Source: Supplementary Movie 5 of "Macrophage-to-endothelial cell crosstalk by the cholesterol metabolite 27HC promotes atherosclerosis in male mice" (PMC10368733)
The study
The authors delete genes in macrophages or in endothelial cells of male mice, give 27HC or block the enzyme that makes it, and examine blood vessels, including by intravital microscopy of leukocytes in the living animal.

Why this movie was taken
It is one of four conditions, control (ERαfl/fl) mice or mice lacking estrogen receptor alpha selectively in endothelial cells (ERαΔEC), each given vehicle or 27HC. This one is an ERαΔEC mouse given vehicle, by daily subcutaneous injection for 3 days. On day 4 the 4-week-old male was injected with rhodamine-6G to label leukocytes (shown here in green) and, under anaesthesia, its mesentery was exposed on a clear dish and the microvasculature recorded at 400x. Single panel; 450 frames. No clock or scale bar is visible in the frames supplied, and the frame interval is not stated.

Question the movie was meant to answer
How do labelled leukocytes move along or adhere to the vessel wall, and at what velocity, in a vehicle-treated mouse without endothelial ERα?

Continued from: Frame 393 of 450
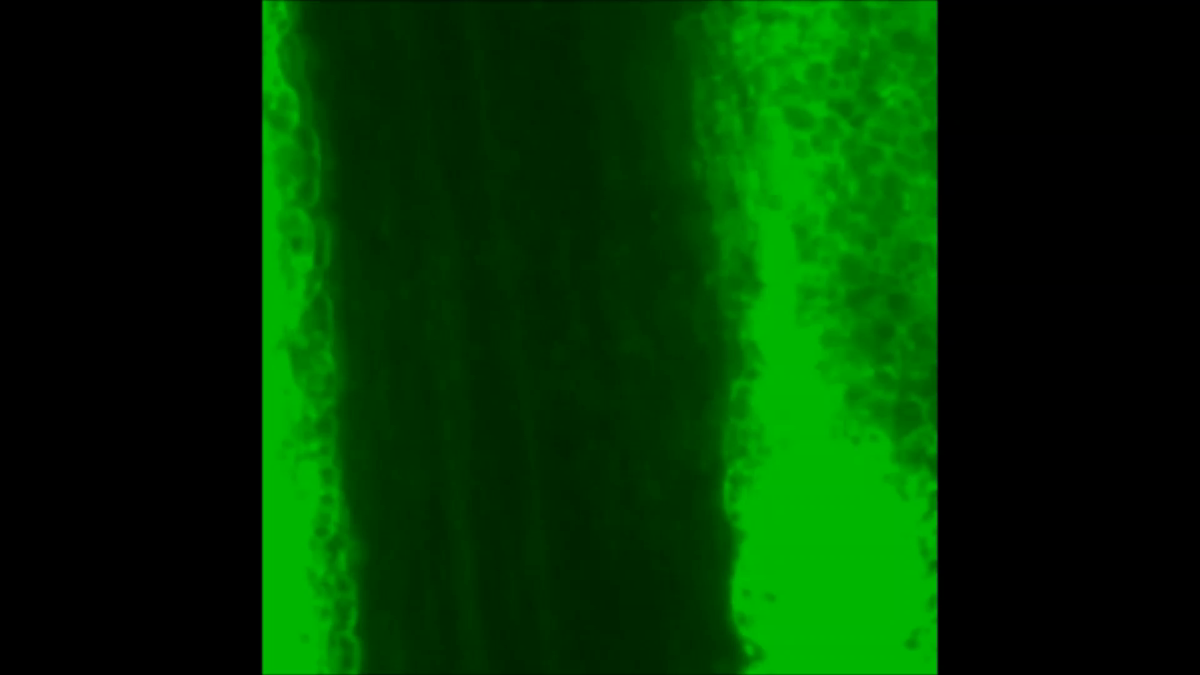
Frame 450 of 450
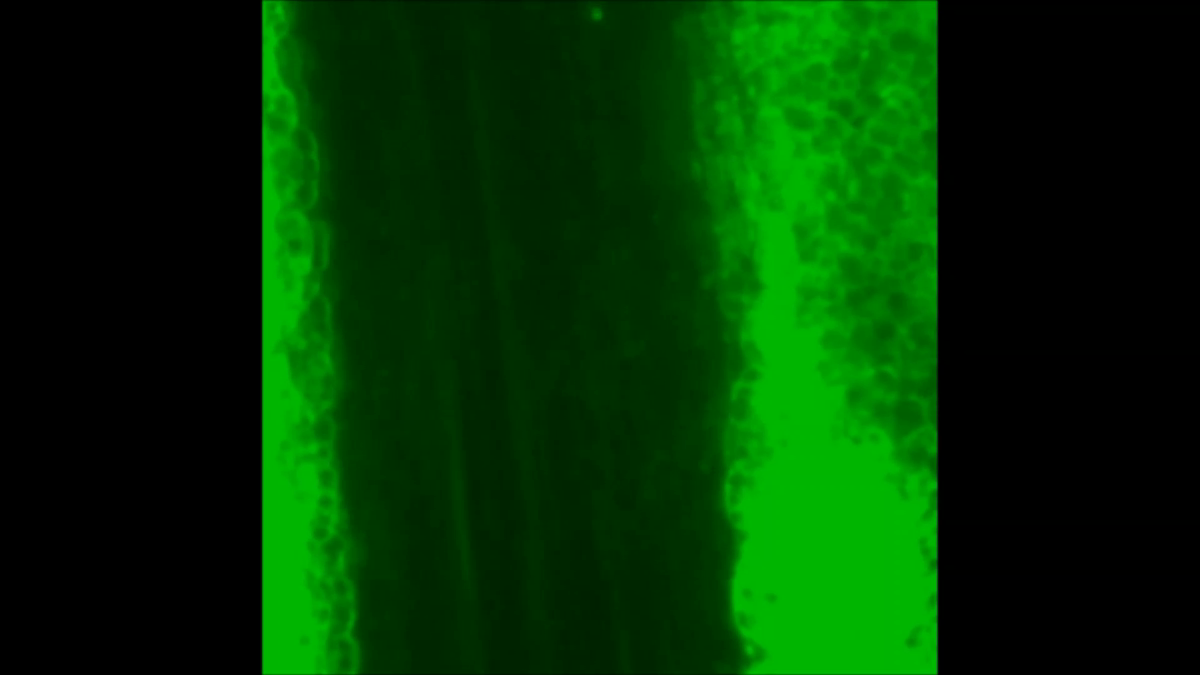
The endothelium catches two more cells after a long quiet spell. Only streaks pass until frame 433, when a bright cell, probably a leukocyte, enters on the side away from the cobbled tissue. It rolls for six frames at about 2% of a lumen width per frame. At frame 439 it is replaced by a streak on its line nearly half a lumen width long. By frame 440 a streak farther along the same line, probably the same cell, lies almost a whole lumen width downstream. That makes free travel roughly forty times faster than rolling, a measure of how strongly brief bonds had held the cell back.

Two faint lines in mid-lumen persist through nearly every frame, so they cannot be read as individual cells. They may be fixed features of the wall or steady streams of labelled cells.

From frame 448 a compact cell, probably a leukocyte, creeps in at the upstream edge near the cobbled tissue. It moves slowly enough to be rolling, but three frames cannot settle it.

Over the movie, this vehicle-treated, ERα-deficient endothelium supports occasional reversible rolling without clear arrest. Absolute velocity needs the frame interval and scale.

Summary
Endothelium can slow passing leukocytes through brief selectin bonds, and chemokine-activated integrins can then stop them. In this vehicle-treated vessel lacking endothelial ERα, the first step appears repeatedly but sparsely and the second never clearly. About seventeen compact cells move slowly along the wall in 450 frames, usually none or one at a time, while free cells pass as streaks. Single rollers are seen at frames 5–19, 65–118, 154–201, 199–214, 279–293, 314–332, 325–375 and 433–438, pairs at frames 73–110 and 231–245. Several end by turning into a streak downstream (frames 20, 215, 244, 246, 294, 376 and 439), so they were released, not lost from focus. The cells at frames 77, 91, 166 and 350 seem to let go, hop and be caught again. No leukocytes visibly accumulate, although bright tissue could hide some at the margins. One faint mark drifts with the wall, so it is tissue or something stuck to it. Selectins and integrins are inferred from behaviour, since neither was labelled.

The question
Labelled cells mostly stream past; a few roll, and none goes from rolling to firm adhesion. Steady rollers advance about 1–1.5% of a lumen width per frame and the pair at frames 231–245 about 3.6%, against roughly a third to nine-tenths for the free cells that can be followed. Absolute velocity is unavailable without frame interval and scale. In the companion movies, ERα-intact endothelium given vehicle also carries scattered rollers at a similar pace per frame. Given 27HC, it holds about a hundred cells creeping more than ten times slower per frame than here, whereas ERα-deficient endothelium given 27HC has more rollers than this movie but at a similar pace. That fits 27HC slowing leukocytes through endothelial ERα. It is one vessel per condition, and frame intervals may differ.

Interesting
Mid-lumen rollers let go at the same places. Six leave or start a hop at about 0.2–0.25 lumen widths from the upstream edge, three are caught again near 0.55, and five leave at about one lumen width. No cell is held in the last 40% of the segment. Selectin ligand may be patchy along the wall, or local wall shape may lift cells into faster flow. I am fairly confident of the pattern, not of the cause. Mapping P-selectin along the vessel and refocusing on both walls would help.

The rounded wall profiles range from about one to five leukocyte widths and some hold dark round inclusions, which suits young fat cells better than smooth muscle. In mouse ear skin, resting leukocytes roll in venules but not arterioles [PMC5438556], so rolling here favours a venule or small vein. Confidence is moderate; smooth muscle actin and lipid staining would test it.

The wall opposite the cobbled tissue shifts outward and downstream, the other margin about half as far, and the lumen ends 2–5% wider. Slight dilation could lower wall shear, but tissue settling or focus drift could explain it. Calibrated diameter and flow measurements would separate these.

